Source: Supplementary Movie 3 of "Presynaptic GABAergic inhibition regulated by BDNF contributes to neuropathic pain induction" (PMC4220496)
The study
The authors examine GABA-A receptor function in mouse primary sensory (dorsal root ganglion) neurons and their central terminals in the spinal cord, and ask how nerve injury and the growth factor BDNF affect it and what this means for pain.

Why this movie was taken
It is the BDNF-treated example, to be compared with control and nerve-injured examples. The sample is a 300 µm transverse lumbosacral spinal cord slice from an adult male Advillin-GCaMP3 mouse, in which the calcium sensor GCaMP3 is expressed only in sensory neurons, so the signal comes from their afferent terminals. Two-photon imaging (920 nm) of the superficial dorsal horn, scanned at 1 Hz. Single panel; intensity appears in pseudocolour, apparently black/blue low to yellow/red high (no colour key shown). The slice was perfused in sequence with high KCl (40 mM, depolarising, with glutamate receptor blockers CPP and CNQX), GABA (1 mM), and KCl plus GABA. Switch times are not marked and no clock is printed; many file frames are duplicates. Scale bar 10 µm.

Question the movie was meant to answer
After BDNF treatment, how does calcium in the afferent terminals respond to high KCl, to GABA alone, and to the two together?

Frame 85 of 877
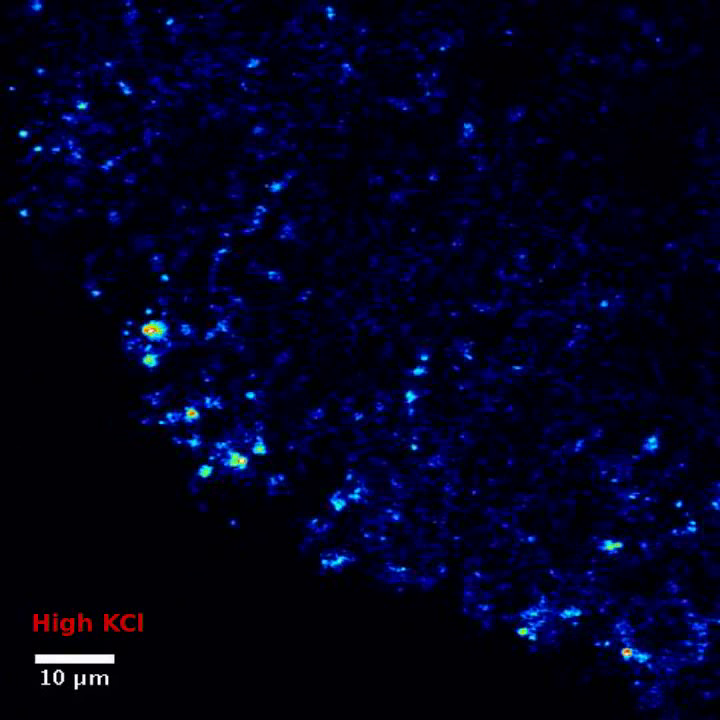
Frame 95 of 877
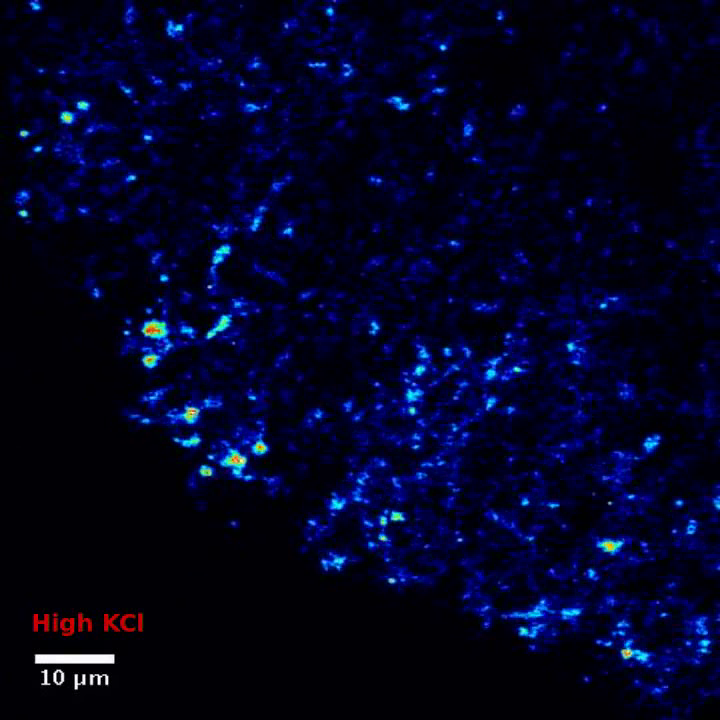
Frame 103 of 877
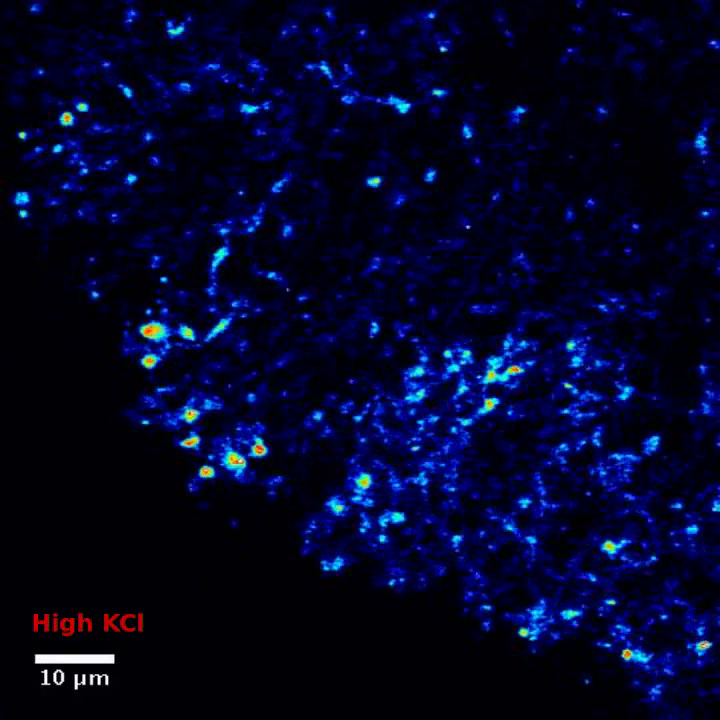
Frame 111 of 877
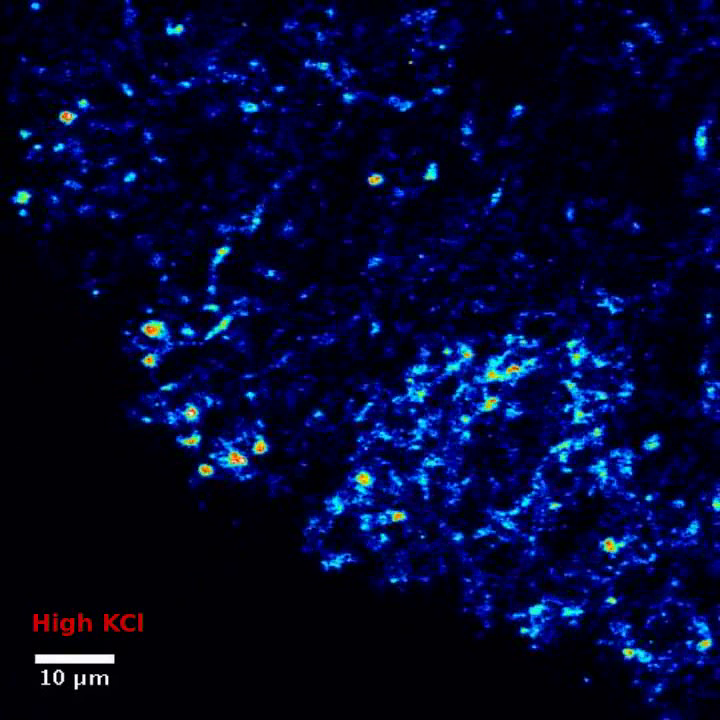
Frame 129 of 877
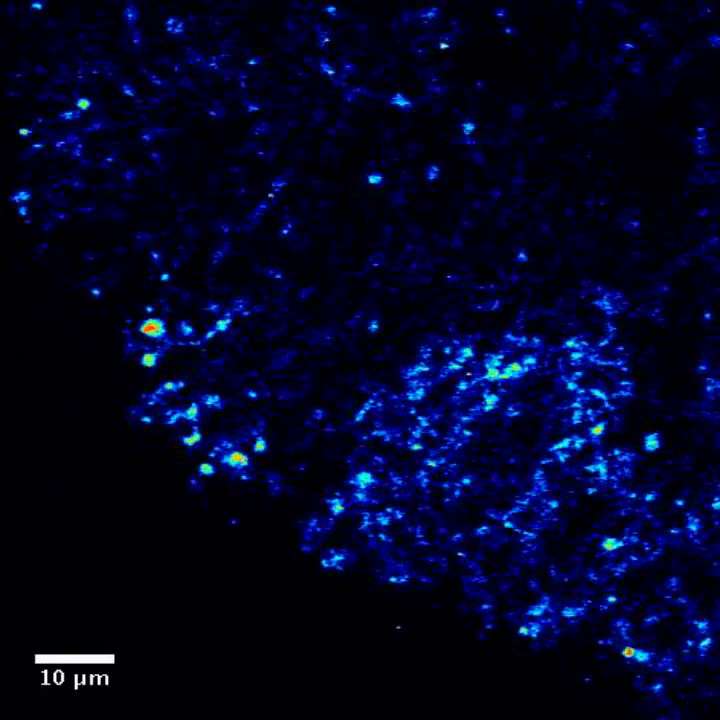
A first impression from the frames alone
GABA with KCl may mainly delay the response, and the fixed exposure may turn delay into apparent loss of amplitude. KCl is labelled for similar spans both times (about 61-119 and 663-723). The first response peaks about when the label ends (117); the second is at about two thirds at 721 and keeps rising after both labels go off, to about 729. Almost all measured boutons were recruited later the second time. Inference: the roughly 80% response may be a later curve cut off before plateau, which differs from a response with a lower ceiling. A threshold or delay effect is plausible for a shunt overcome as potassium climbs. The late rise could also be release from GABA as it washes out, or simply slower solution exchange.

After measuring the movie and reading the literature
Second response is late and smaller; cause untested
In one BDNF-treated slice the second potassium response (given with GABA) is about ten seconds late against the movie's labels and about a third smaller, and because its fall is late as well as its rise, late solution arrival or misplaced labels fits better than GABA delaying a response that is then cut off, although the movie contains no direct test of when the solution arrived.

First, what is missing: no dye or bath marker shows when potassium arrived, KCl alone was not repeated, and no exposure reached a plateau. The cause of the delay and of the smaller response is therefore inferred, from one BDNF movie.

The observation holds. The two potassium labels are equally long and identical in all three movies. In the BDNF slice the second response reaches half height 11-12 frames later and peaks ten frames later, at frame 729, after the labels end. At frame 721 it stands at 57-62% of the first peak.

The interpretation, a delayed curve cut off by fixed exposure, is not supported. Rise is later in 93% and fall in 92% of 142 regions; a cut-off predicts no later fall. One lag of 9.5 frames with a scale of 0.63-0.68 fits with R2 0.98, while lag without amplitude loss reaches only 0.32-0.55; the rising slope is 0.80-0.88 of the first. The 32 of 142 regions with little or no amplitude loss are delayed as well, and delay is unrelated to amplitude loss. The injured slice, with the same drug order, shows no lag.

Late delivery or label placement fits best, at 0.65. Methods cite variable diffusion time, and responses are scored by their maximum over 270 frames, including peaks after the label. Bars in Figure 4 start about 16-21 frames before the movie's KCl labels; against them the BDNF lag shrinks to 3.5 frames with the scale unchanged.

Several measurements go the other way. The rise moves about four frames more than the fall. Region-by-region rise times follow with slope 0.53, where a pure shift predicts 1, though scatter lowers it. Steps near GABA onset suggest that solution was not grossly late. In control, where inhibition is strongest, the rise is also later in 80% of 75 regions, with a changed shape, so GABA may contribute to a late rise. With the figure's bars, scale alone gives R2 0.92-0.93 and the injury lag becomes about -7, so neither annotation is a safe clock.

A narrowing of 3-4 frames remains in the BDNF and injured slices, not in control, and could be a weak threshold effect, rundown or a shorter pulse. The nearest print is the source paper, which plots these traces without latency; variable delivery in slices is a known hazard (PMC4045546). The useful caution covers these three movies only: their labels should not be used to read latency as biology.

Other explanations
1. GABA raises a threshold and the fixed exposure cuts off the delayed curve (the reader). For: pulse narrower in 76% of 142 BDNF ROIs and 62% of 117 injury ROIs; rise moves more than fall; control rise late in 80% of 75 ROIs. Against: a cut-off predicts no later fall, but fall is late in 92% of 142; lag alone fits badly; slopes are lower; delay unrelated to amplitude loss; no lag in injury. As main cause of both the delay and the smaller size: 0.1. A partial GABA contribution to the late rise is not excluded.
2. Release as GABA washes out. For: the second peak is after both labels end. Against: one continuous curve of the same shape as KCl alone; in injury KCl alone peaks 38 frames after the label ends. 0.05.
3. Slower or weaker potassium wash-in the second time, giving lag and lower amplitude together: a variant of the favoured view, not separable.
4. Repeat rundown, bleaching or focus change: could explain amplitude, not the lag; untested.
5. Pieces of recording aligned by hand: Methods describe 300-frame pieces and labels sit about 60 frames into each 300, but no clear join was seen in the BDNF movie near 300 or 600. Not shown.
The remainder of about 0.2 is left for mixed or unlisted causes.

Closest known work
Nearest: PMC4220496 (source, opened): the same recordings plotted and diffusion variance stated; what is left is only the latency measurement and the mismatch between movie labels and figure bars.
PMC4045546 (opened in part): variable solution-to-tissue delay in brain slices can mislead pharmacology; same kind of hazard, but cortex, other agents and much slower effects.
PMC5105942 (opened in part): GABA conductance raises rheobase in sensory neurons by shunting, the threshold idea; spikes and dynamic clamp, not potassium and calcium.
PMC2565671 (opened in part): GABA-A block increases optically recorded afferent excitation; no potassium or latency test.
PMC8387147 (search listing only, not opened): GABAergic inhibition of presynaptic calcium transients.

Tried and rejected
Tissue displacement as a marker of potassium arrival: shifts too small and not time-locked. Low-response and dark pixels as switch markers: small steps near GABA onset, but contaminated by calcium signal. Joins between 300-frame pieces: none clear near 300 or 600 in BDNF or control; jumps at 295 and 341 in injury; smaller jumps at 215, 271, 431 and 497 in BDNF, unexplained. A bright bouton that seemed to vanish near frame 640: not reliably located, no claim, and a focus change is not excluded. The first label scan missed the labels in the other movies and was redone. A mechanistic potassium-ramp model with threshold was not fitted.

